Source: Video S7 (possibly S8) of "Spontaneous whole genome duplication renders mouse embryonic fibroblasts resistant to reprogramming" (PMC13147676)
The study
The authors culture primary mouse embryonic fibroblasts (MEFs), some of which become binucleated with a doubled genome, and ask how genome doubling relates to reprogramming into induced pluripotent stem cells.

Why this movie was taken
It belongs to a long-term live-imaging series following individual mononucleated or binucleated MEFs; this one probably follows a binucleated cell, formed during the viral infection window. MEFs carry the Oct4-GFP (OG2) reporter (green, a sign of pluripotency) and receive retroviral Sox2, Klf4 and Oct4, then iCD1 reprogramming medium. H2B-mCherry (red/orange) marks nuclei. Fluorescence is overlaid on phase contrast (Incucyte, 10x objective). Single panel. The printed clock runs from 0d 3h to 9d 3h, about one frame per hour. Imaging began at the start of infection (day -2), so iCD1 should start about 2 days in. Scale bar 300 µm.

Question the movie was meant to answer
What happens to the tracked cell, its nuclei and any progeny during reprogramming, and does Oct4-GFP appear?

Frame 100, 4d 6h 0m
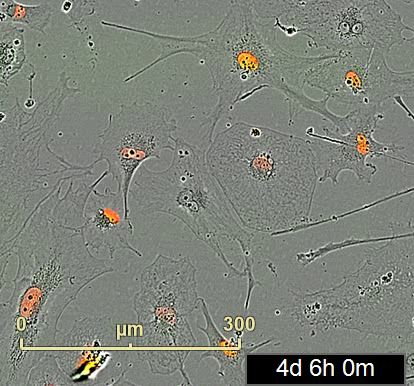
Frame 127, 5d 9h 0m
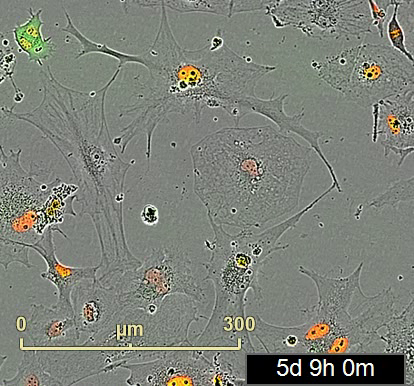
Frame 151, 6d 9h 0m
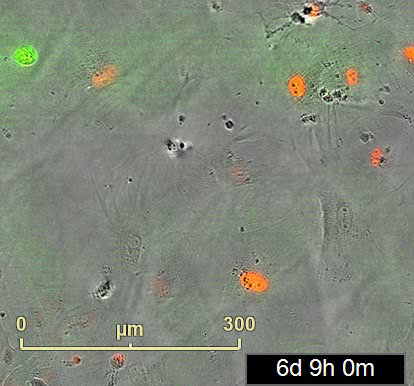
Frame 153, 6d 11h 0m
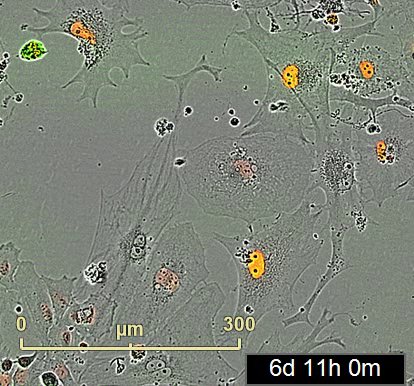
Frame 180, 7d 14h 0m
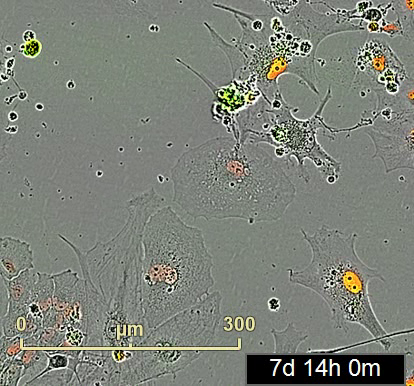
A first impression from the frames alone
Probable Oct4-GFP activation begins in a mononucleate cell, precedes its binucleation and ends in collapse. Seen: cell-filling GFP emerges from about 4d 22h in a spread cell with one nucleus. The cell rounds at 5d 4h-5d 5h and respreads with two nuclei, and signal rises to a peak at 5d 20h, about twice that of earlier dying cells, before abrupt contraction at 5d 21h. Inference: here genome doubling cannot have caused reporter onset. The reverse order suggests that early reprogramming, or strong factor expression, might perturb cytokinesis and then viability. A doubled cell sampled only at the end would have been read as doubling leading to Oct4. Stress autofluorescence in a doomed cell remains possible.

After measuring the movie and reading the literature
Pluripotency reporter glows before failed cell division
In one untracked mouse fibroblast, the green pluripotency reporter came on while the cell had one nucleus; about ten hours later the cell failed to split in division and ended with two nuclei, kept brightening at a similar pace, and collapsed about 15 hours after that, but one cell cannot show whether these events are linked.

What cannot be settled comes first. There is no reporter-negative control, no endogenous Oct4 or Nanog stain, no DNA content and no rate of failed division in green versus non-green cells, so cause is untested, and the case is one cell.

The observation itself holds. A bystander fibroblast at upper left carries one smooth H2B-mCherry nucleus from about frame 99 to 121. Cell-filling green passes threshold at frame 114 (4d 20h, about day 2.8 of iCD1), slightly earlier than stated. The cell is a sphere at 122, lobed and cut by the field edge at 123, and one outline with two nuclei at 124. One nucleus of about 250-275 um2 becomes two of about 125-148 um2 with the same summed red, as expected from mitosis with failed cytokinesis. The furrow itself was not seen.

The green is probably true reporter (0.85). At its peak red/green is 0.04-0.05, close to green cells in MOESM6 (frame 115) and the colony in MOESM14, whereas earlier dying cells in this field give 0.73-1.29 and are about half as green. Against this, a debris-like clump at frame 180 has ratio 0.32, the cell's own remnant reaches 0.24, and cytoplasmic hue at onset was not isolated. Cytoplasmic green rises 0.021 per hour before and 0.020 after the failure; the whole-cell slope falls from 0.026 to 0.022, with some saturation late.

So in this one cell the visible doubling did not start the reporter, unless it was already tetraploid with one nucleus before entering the field. The wider inference, that reprogramming disturbs cytokinesis and survival, is not supported beyond order. Of two green cells whose division I followed, one failed (here) and one split normally (MOESM13). One of two large binucleate cells there turned green long after becoming binucleate. One green cell in MOESM7 collapsed without observed mitosis. The full sequence appeared in 0 of 5 opened movies, sparsely viewed. Binucleates also accumulate in these MEFs without reprogramming factors. I favour no causal link at 0.6, an inference.

This is most likely Video S7 (Fig. 2B Case 3), whose tracked cell is another one. The paper scores colonies from binucleates formed before iCD1, so this late binucleate is outside its tally. What remains is modest: single-cell Oct4-GFP was seen both before and after binucleation, so end-point images cannot give the order. A count of failed and normal mitoses in GFP+ and GFP- cells, with non-OG2 controls, would decide.

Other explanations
1. Early reprogramming or strong factors caused the failure and death. For: order; PMC4560784 (factors induce replication stress) and PMC2809090 (replication stress can cause cytokinesis failure), abstracts only. Against: 1 green cell divided normally. Untested rate. Probability 0.25.
2. Doubling caused the death (Case 2, p53). For: death about 15 h later. Against: 1 green cell in MOESM7 died without observed mitosis; binucleate cells persist for days. p53 not measured. Probability 0.35; compatible with the best reading.
3. Stress autofluorescence. For: the cell dies; a greenish debris clump at frame 180 (ratio 0.32); onset hue not isolated. Against: ratio 0.04-0.05 at peak, smooth signal from 25 h before collapse in a spread cell that enters mitosis. No non-OG2 control. Probability 0.1.
4. Two overlapping nuclei from the start. Against: single smooth outline, area and red budget. Probability 0.04.
5. Two closely pressed sisters rather than one binucleate cell. Against: no boundary for 15 h; no membrane marker. Probability 0.05.
6. Cell swap at frames 121-124. Against: same place and green level, no other green cell near. Probability 0.04.
7. Already tetraploid with one nucleus before entering the field. Not testable; it would make this a second doubling and weaken the order argument. Probability about 0.1.

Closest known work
Opened: PMC13147676 (source) is the nearest and the only paper opened. Same: cytokinesis failure in MEFs, GFP in mononucleate controls, death as a binucleate fate. Differs: doubling precedes reprogramming and colonies are scored. Left as new: one cell in which reporter onset comes before the failed division.
Not opened, abstract only: PMC4560784 (reprogramming factors induce replication stress), PMC2809090 (replication stress to cytokinesis failure and tetraploidy), both; PMC9186763 (Oct4-GFP reporter monitoring in iPSCs) and PMC5085977 (imaging reprogramming in MEF x ES fusion hybrids), both a check.
Six searches (an earlier draft said seven) showed no tracked cell with this order; they cover titles and abstracts only.

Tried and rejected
Autofluorescence: made unlikely by peak hue, not excluded (frame 180 clump 0.32; onset hue not isolated).
Overlapping nuclei: disfavoured by area and red budget.
Doubling changing the reporter rate: none found in cytoplasm; whole-cell slope slightly lower after (0.026 to 0.022); saturation could hide or create a small change.
Green haze or defocus: local background 6-13 against 28-80 in the cell; defocused frames 29 and 151 lie outside the window.
All green cells fail division: contradicted by 1 cell in MOESM13.
Green always precedes binucleation: contradicted by 1 cell in MOESM13, binucleate by frame 90, green by about 121-145, partly faded by 160.
Not run: counting failed against normal mitoses in green and non-green cells; no calls remain. Checks failed (movies not yet opened).

